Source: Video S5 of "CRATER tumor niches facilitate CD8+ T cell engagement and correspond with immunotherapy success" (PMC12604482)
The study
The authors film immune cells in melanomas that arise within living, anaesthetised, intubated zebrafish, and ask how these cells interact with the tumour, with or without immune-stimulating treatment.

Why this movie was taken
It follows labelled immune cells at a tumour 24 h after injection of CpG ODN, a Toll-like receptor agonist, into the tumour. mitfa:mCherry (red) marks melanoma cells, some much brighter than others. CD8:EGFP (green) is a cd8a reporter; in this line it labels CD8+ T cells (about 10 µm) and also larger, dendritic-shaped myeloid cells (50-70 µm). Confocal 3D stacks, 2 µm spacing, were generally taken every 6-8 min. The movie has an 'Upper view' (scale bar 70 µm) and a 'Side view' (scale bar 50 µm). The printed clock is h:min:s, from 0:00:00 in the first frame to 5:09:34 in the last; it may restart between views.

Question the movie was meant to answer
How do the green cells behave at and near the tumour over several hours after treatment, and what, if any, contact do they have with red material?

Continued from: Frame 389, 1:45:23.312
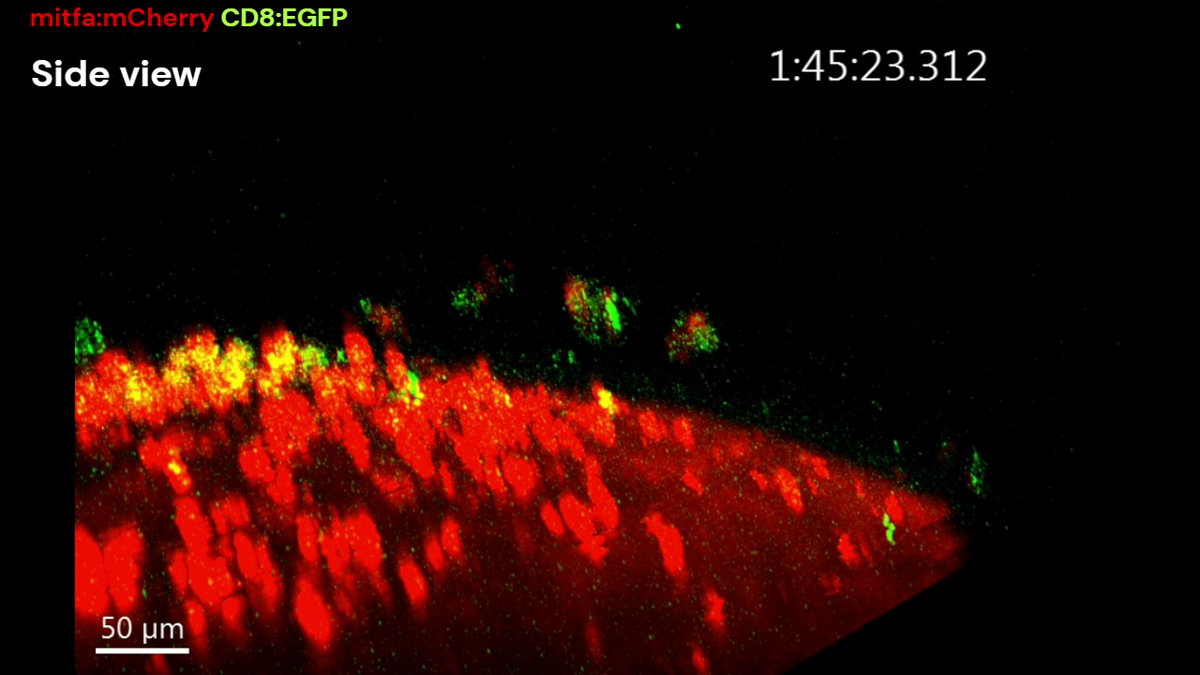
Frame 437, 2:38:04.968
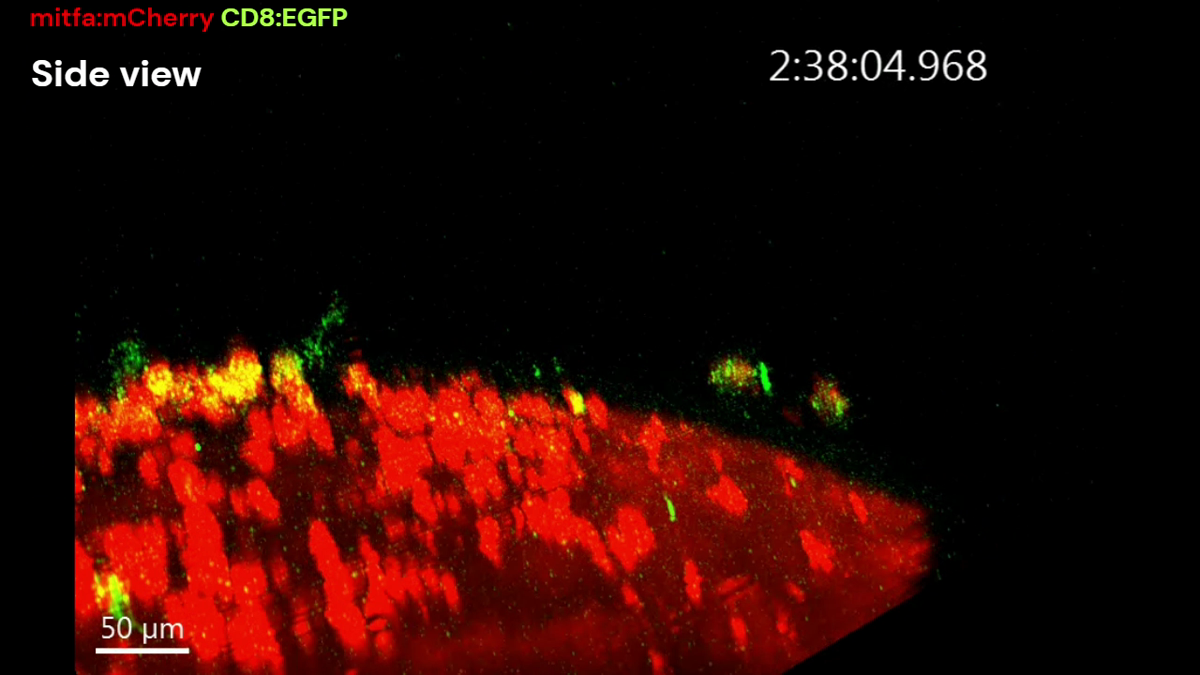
Two EGFP+ cells now move under their own power, one through the melanoma and one along its surface. Inside the tumour, a small, thin, bending cell moves inward from near the margin, covering about 100 µm by 2:38 after subtracting the tumour's own shift of under 20 µm. It averages nearly 2 µm/min but unevenly: one step of about 45 µm falls between 2:24 and 2:31, either a fast run or a switch to another cell. It passes melanoma cells without a visible arrest or kill.

The EGFP+ cell at the melanoma surface holds its apparent contact until 2:18, then leaves. A similar cell lies about 85 µm nearer the margin at 2:24 and another 80 µm along at 2:31, below the overlying pair, then is gone. The same sequence appears from above, so one rapidly running cell is likely, and its stay beside melanoma cells was reversible.

Granular EGFP+ patches gather over the tumour: one has been in view at the field's edge since 1:45, and another extends about 40 µm above the surface by 2:38, probably myeloid cells. Beneath them, the superficial double-positive area falls from about 2,700 to 2,000 µm² after 2:05, through loss of overlap or cells leaving the volume.

The overlying pair slides another 75-80 µm at constant projected spacing. The outermost EGFP+ cell disappears after 2:11, as from above. A deep double-positive object appears by 2:31.

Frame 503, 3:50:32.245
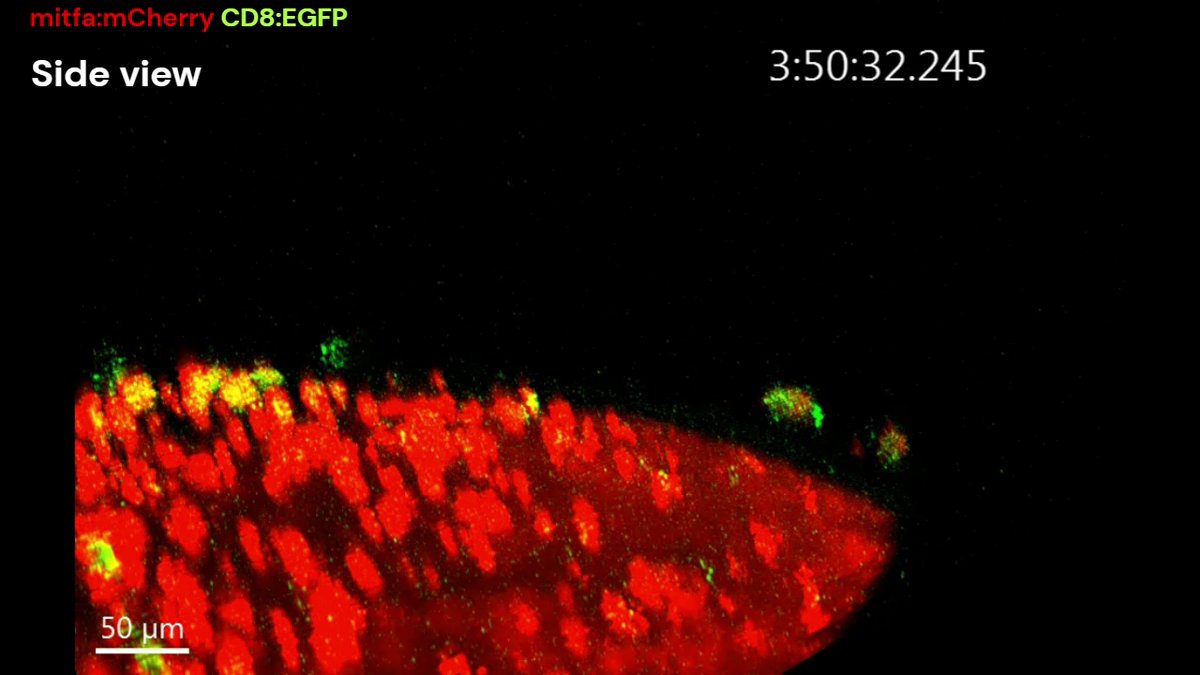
The T-cell-like cell inside the melanoma switches from inward travel to local wandering. After correction for tumour drift, it advances outward about 40 µm by 3:11, then doubles back roughly 25 µm by 3:24, bending throughout, and stays near that spot to 3:50. Such turning fits local search better than commitment to one target. At 3:50 a branched EGFP+ outline about 50 µm deeper is a second cell, because the first is still in view. No melanoma cell is visibly lost to either.

Over the tumour, the elongated cell curls around its partner, shortens, and lies along its lower edge by 3:50. The partner rises taller at 2:51-3:11 and then flattens, just when it narrowed and spread from above, so it is reshaping in depth, as a myeloid cell could. Bright EGFP also runs along its opposite side for part of this time; the surface cell last seen below it at 2:31 could have joined, but this is a guess. Both patches shift outward another 30-35 µm, until the outer one overhangs the margin, so sliding explains much of their movement.

The granular process above the melanoma compacts into a patch without obvious mCherry. The superficial double-positive area falls further to about 1,600 µm², with a dark space opening beneath its centre from 3:17. The deep double-positive object persists, fitting lasting association or autofluorescence, not proven uptake.

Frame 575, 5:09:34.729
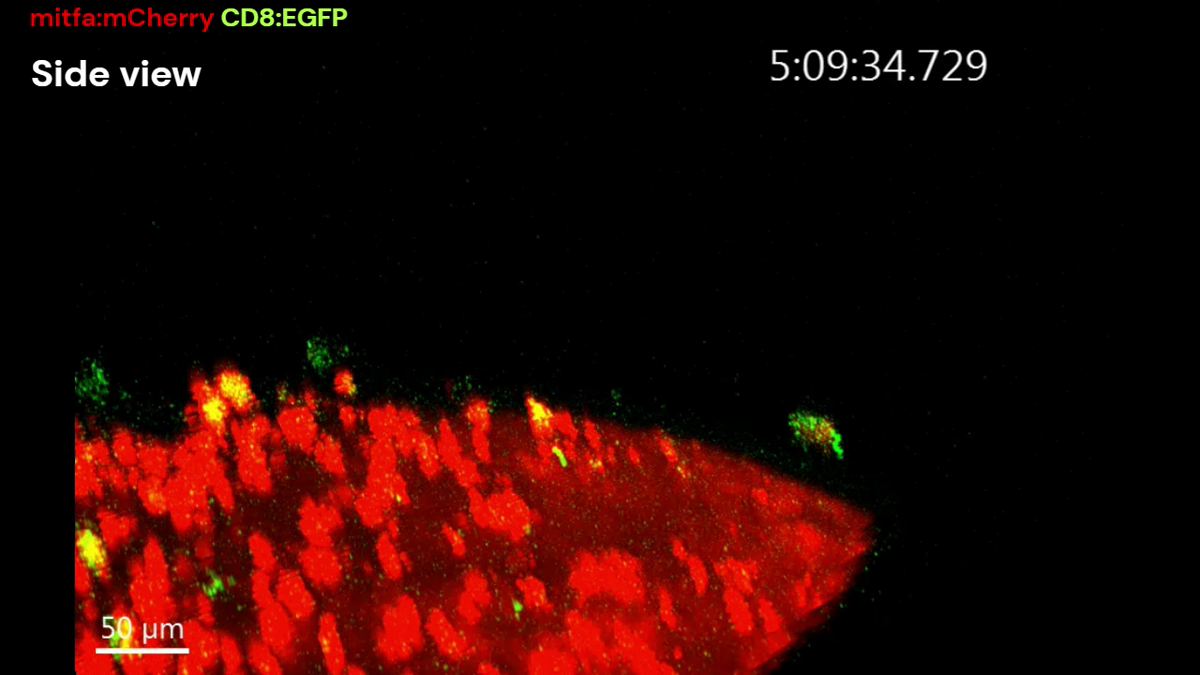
Two T-cell-like cells now search the melanoma at once. The shallower one, the wandering cell seen earlier, remains just beneath the surface, bending and shifting by about 35 µm after drift correction. It overlaps a melanoma cell around 4:16-4:43, matching the contact seen from above, then moves off and ends beside a double-positive surface cell. The deeper one, followed since 3:50, moves inward by roughly 80 µm if the sightings belong together. Neither visibly kills a melanoma cell.

The superficial double-positive cluster, shrinking since about 2:11, now falls from about 1,600 to 480 µm². Flanking double-positive cells disappear, the remainder forms an arch by 4:16-4:30, resolves into rounded bodies at 4:43 and narrows from about 55 to 30 µm. Below it the bright melanoma surface recedes, so the remnant stands above its neighbours. Myeloid cells loaded with tumour material could round up this way, but so could bright melanoma cells. From above, the matching double-positive area was carried to the field's edge and had almost vanished by 4:16, so drift out of the volume could explain much of the loss; no engulfment is seen.

Over the tumour, the elongated cell still reshapes against its partner, making this the most durable association. The outer patch is gone by 4:16 after overhanging the margin, so shedding or exit from the volume remain possible. The deep double-positive object persists.

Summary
In this CpG-treated melanoma, cd8a-reporter cells behaved differently over the tumour and inside it. Matching events show that both views very probably show one recording. Over the tumour, granular EGFP+ patches, probably myeloid cells, carried mCherry. An elongated EGFP+ cell stayed beside one patch for over five hours, repeatedly extending, bending and compacting. From the side, a dark gap separated this pair from the melanoma, so the on-and-off overlap seen from above at 1:12-1:38 was probably superimposed depths. From above, the pair moved about 340 µm relative to the melanoma cells between 0:26 and 5:16, probably carried by overlying tissue. An outer patch overhung the margin by 3:50 and was gone by about 4:16-4:23, through shedding or exit from the volume.

Inside the tumour, small, thin EGFP+ cells crawled at roughly 1.5-2 µm/min, turning and changing shape, as scanning T cells do (1:45-2:38, 2:38-3:24, 5:16-5:35); T cells in a mouse melanoma core averaged 1.4 µm/min (PMC7387409). A surface cell instead appeared to run at 10 µm/min or more between 2:18 and 2:31. Superficial double-positive area shrank from about 2:11 to the end, from roughly 2,700 to 480 µm². No melanoma cell was visibly killed.

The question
The movie answers this partly. It clearly shows that EGFP+ cell behaviour varies: small cells move through melanoma, a surface cell stays put and then apparently runs, and an elongated cell remains beside a granular partner above the tumour. Contact with melanoma is temporary or only apparent: a small cell overlaps one melanoma cell for about half an hour (4:16-4:43, both views) and then leaves, while a surface cell keeps apparent contact until 2:18. EGFP and mCherry coincide in overlying patches and in persistent double-positive objects, compatible with retained tumour material, but no engulfment is seen and autofluorescence is not excluded. Marker and shape cannot prove identity, and without a matched untreated comparison nothing can be attributed to CpG.

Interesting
1. The elongated cell's hours-long association with its granular partner could be a T cell held by an antigen-presenting cell outside the tumour. Another movie of this study labels a large granular EGFP+ body as a CD8+ dendritic cell, which fits the partner. I am confident of the association, but not of the cell types or signalling. Separate T-cell and myeloid reporters plus a T-cell calcium sensor would test this.

2. Tissue over the melanoma, perhaps skin, appears to slide across it, carrying immune cells with it. The gap in mCherry travels with this layer and the signal returns after it passes, so the gap is more likely a shadow or indentation than a hole in the tumour. Confidence in coherent sliding is fairly high; whether it reflects physiology, swelling or mounting is unknown. Labelling skin and tumour-surface landmarks, in treated and untreated fish, would separate passive transport from crawling.

3. The superficial double-positive cells dwindle to a few rounded bodies while granular EGFP+ patches sit above the melanoma. Immune removal of tumour material is possible, but melanoma cells also drift about 170 µm from above, so many may simply leave the field. Confidence is high for the loss of overlap in view and low for uptake. Spectral unmixing, fish lacking mCherry, photoconverted melanoma with a myeloid membrane marker, and a larger imaged volume would separate these.

